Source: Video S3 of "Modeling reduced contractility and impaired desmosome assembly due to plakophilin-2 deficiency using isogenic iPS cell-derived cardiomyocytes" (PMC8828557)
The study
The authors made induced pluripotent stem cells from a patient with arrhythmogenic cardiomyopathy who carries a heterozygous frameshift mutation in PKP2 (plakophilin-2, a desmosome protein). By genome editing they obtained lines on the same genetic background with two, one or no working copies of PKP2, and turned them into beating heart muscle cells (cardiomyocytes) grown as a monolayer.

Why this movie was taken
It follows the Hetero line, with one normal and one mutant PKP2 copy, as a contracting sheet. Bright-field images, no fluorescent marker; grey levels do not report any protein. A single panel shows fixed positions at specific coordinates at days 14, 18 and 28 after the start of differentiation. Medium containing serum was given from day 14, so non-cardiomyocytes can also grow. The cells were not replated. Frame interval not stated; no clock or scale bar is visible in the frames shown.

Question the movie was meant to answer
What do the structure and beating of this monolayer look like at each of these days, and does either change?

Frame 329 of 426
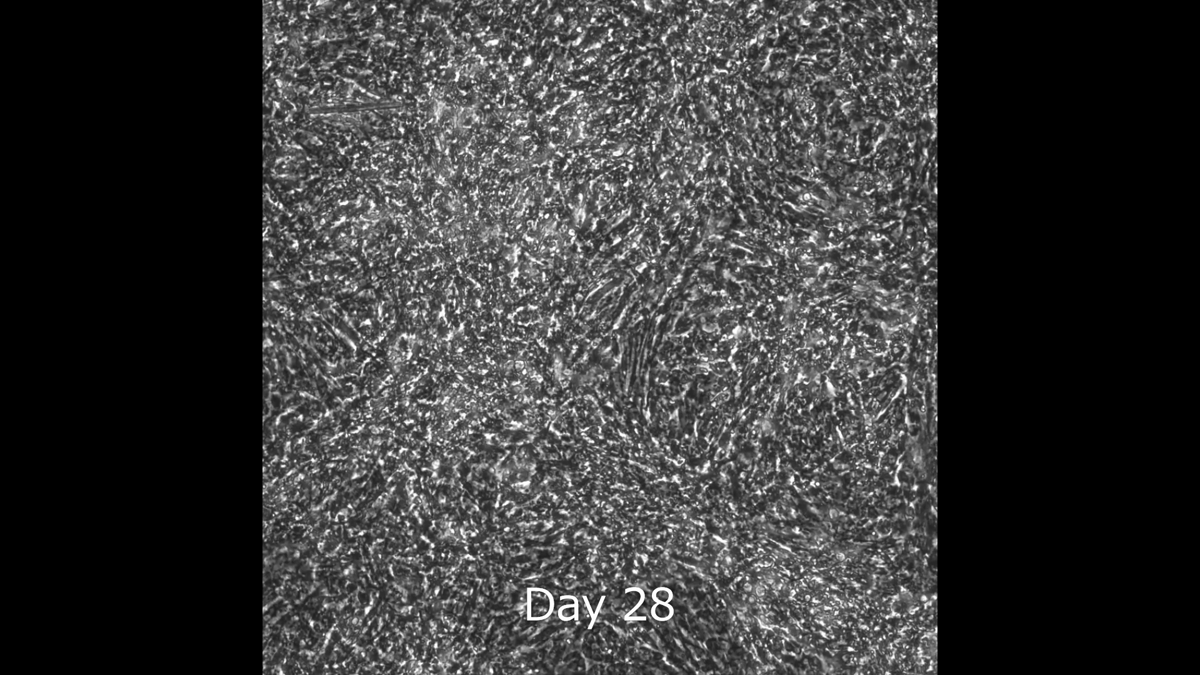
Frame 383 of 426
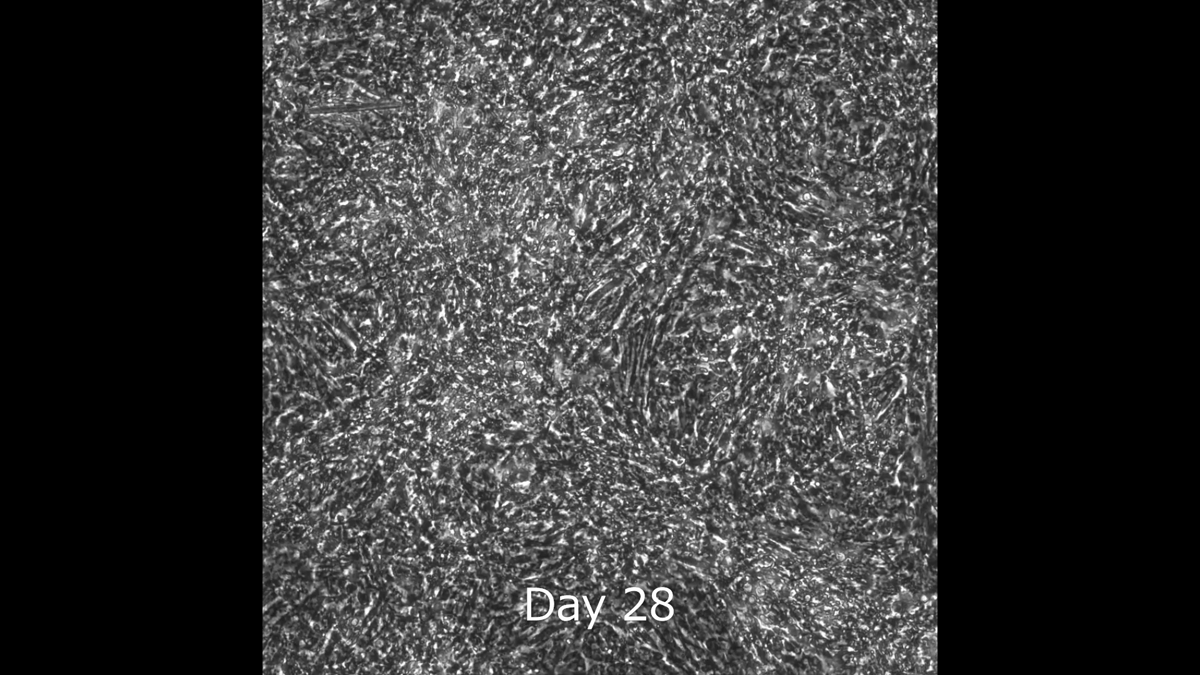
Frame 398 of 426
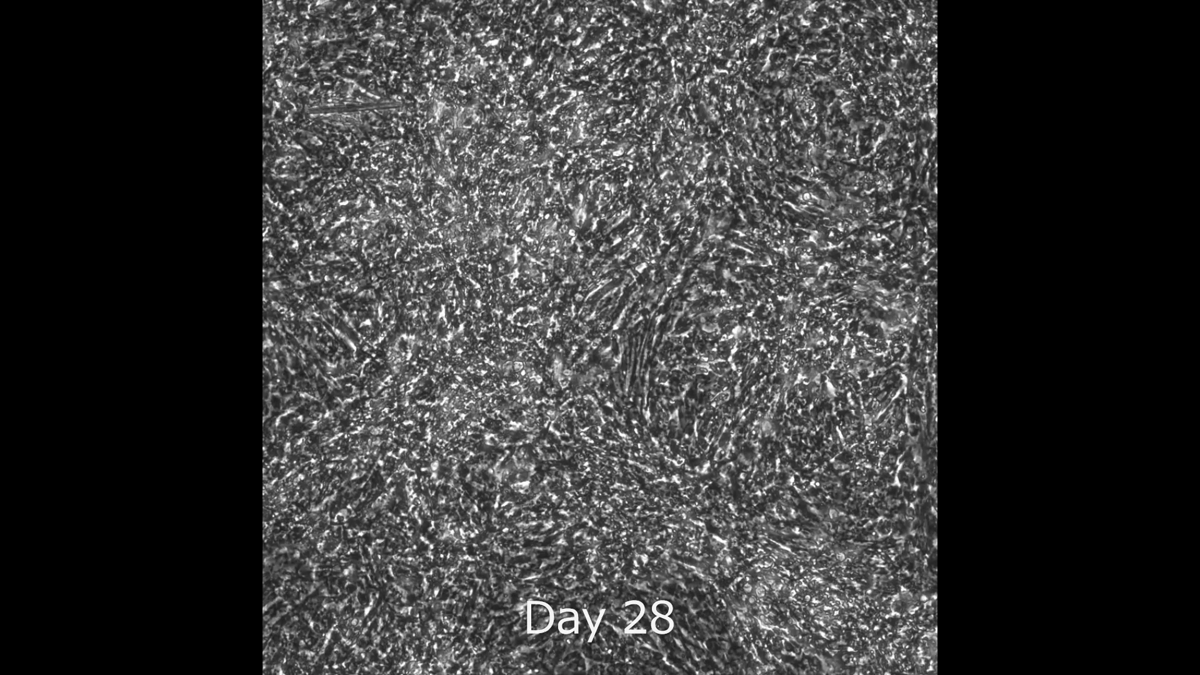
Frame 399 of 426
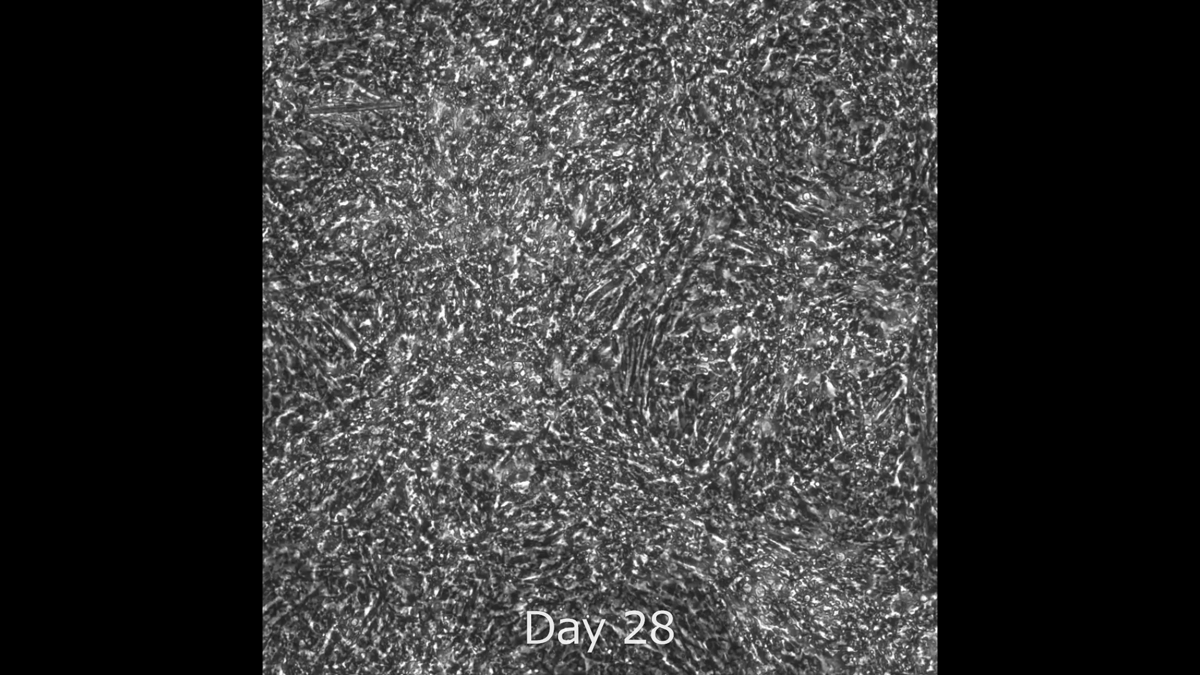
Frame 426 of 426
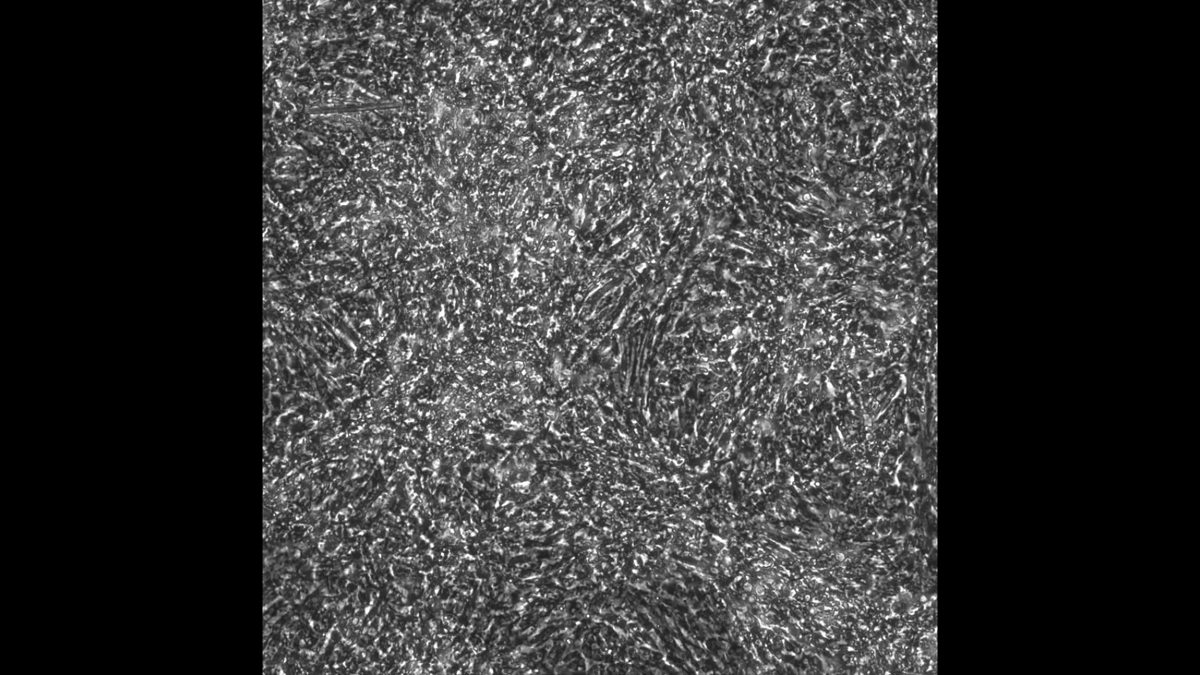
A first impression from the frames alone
The single long pause is shorter than two cycles, which argues against one simply dropped beat of a steady pacemaker. Seen (notes): day 28 beats come every 12 to 15 frames, then the last stroke follows after about 20 frames with a clear rest. Inference: one missed beat from an otherwise unchanged clock would leave about 26 to 28 frames. A 20 frame gap fits better with a pacemaker that slowed or was reset, a switch of pacing site, or conduction block of the Wenckebach kind, in which the pause is known to be shorter than two cycles. The movie shows motion and not excitation. It is a single event at the end of the file, and a held or duplicated stretch added in editing is also possible.

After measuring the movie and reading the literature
Heart-cell sheet speeds up, then briefly pauses
In one of three clips of heart-cell sheets with one working PKP2 copy, beating quickened over about nine beats, stopped for one and a half cycles and restarted by the same route; the cause is unknown.

The test that would settle the cause, a long voltage or calcium recording including the source, cannot be run on this film. What follows is one event: 1 pause in 10 intervals, in 1 of 3 heterozygous clips.

That day 28 sheet does pause, for less than two cycles. Contractions sweep the field at intervals of 15.4, 14.4, 12.9, 13.4, 13.4, 13.7, 13.0, 12.8 and 13.8 frames, then 20.2. All four quadrants and an independent PCA measure agree. The sheet relaxes smoothly beyond the level reached between fast beats. The rest frames differ and are not blends, while the same test detects true duplicates at clip ends in the other films. It is not an editing hold, although frames cut out of a still rest cannot be excluded.

What the first reader missed is the run-up: the rhythm shortens after the first beat, and the last cycle before the pause is a little long. A fixed clock with one beat dropped along a path of constant delay would give 26 to 27 frames and is rejected.

The wave after the pause enters at the lower left and crosses to the upper right as before (correlation 0.94), so a switch of pacing site is not supported in view. Nothing in the field contracts during the rest, so any block lies outside the image.

Two readings survive. An outside focus may have quickened and hesitated, as mouse cultures without a disease mutation can do. Or a steady source was conducted with growing delay until one beat failed, the Wenckebach pattern. A source near 13.0 frames fits, but the period is fitted, delay falls at 2 of 9 steps, pauses of about 14 to 20 frames would fit about as well, and lag inside the field does not peak before the pause. I favour the first, weakly.

The corrected line is regular in 3 of 3 clips, and the heterozygous sheet is equally regular at day 18. The PKP2-null line at day 14 has regional long intervals on the right and mid-left while centre and upper left continue, which is not the same event. One clip per line and day cannot link the pause to genotype.

I found no rhythm analysis of the heterozygous line in the text read, Figure 2 or Supplementary Figure 3; other figures were not opened. The nearest disease result is ectopic activity in DSG2-deficient but not corrected cells. This is a modest, apparently unreported instance of a familiar irregularity.

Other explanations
1. Simple dropped beat of an unchanged clock with constant delay: predicts 26-27 frames, seen 20.2; <3 %.
2. Held, duplicated or spliced frames: a check shows small non-zero changes, smooth relaxation and no jump. Frames removed within a still rest cannot be excluded from pixels alone; ~3 %.
3. Change of pacing site: same entry corner and nearly the same map, so no switch in view; a switch between two distant sites on the same side is not excluded; ~4 %.
4. Premature beat with reset: none seen in 9 intervals before the pause (minimum 12.8, within the plateau); concealed outside the field cannot be tested; ~2 %.
5. End of re-entry: a one-way sweep shows no rotation in view; untested outside; ~2 %.
6. Electrical pacing at 1.5 Hz: described as a separate measurement, and the intervals vary; ~1 %.

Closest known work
PMC8828557 (source, opened): same film; 2:1 block in NHEJ, no irregular Hetero rhythm found.
PMC9541716 (opened, passages), nearest for the event itself: mouse cultures show runs of short intervals and longer pauses, with abrupt changes in wave direction. Same: pauses in spontaneous beating without a disease mutation. Different: here direction hardly changes, and cells are human PKP2 heterozygous.
PMC8283207 (opened, passages), nearest disease model: isogenic DSG2-deficient iPSC cardiomyocytes with abnormal ectopic activity in 5/32 mutant and 0/28 corrected samples and slower conduction. Different: homozygous DSG2, electrodes, ectopic beats and not pauses.
PMC10932571 (opened, passages): PKP2 knockout micro-heart muscle; slower conduction, slight beat-rate differences.
PMC12905712 (abstract only): sinoatrial Wenckebach in a patient, progressively shortening intervals then a pause.
PMC4452796, PMC11041734 (abstracts only): unstable rat monolayers; PKP2 restoration.
What is left as new: one measured pause with run-up in one Hetero PKP2 clip.

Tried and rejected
Duplicate, blend and splice tests: no hold. Local beat during the pause: none. Shift of starting corner: none in view. Conduction spread seemed to track the preceding interval (Spearman -0.95), but using the same tiles for every beat changed the values and gave alternation (0.81, 0.91, 0.85, 1.37, 0.96, 1.25, 1.01, 1.31, 1.44, 0.91, 0.79), probably frame-phase and relaxation-overlap effects, so I do not rely on it. The Wenckebach fit discriminates poorly between pause lengths, and in-field lag does not peak before the pause. HDR day 28 at 15.4 frames per beat gave constant timing and spread, so the method does not create such irregularity.

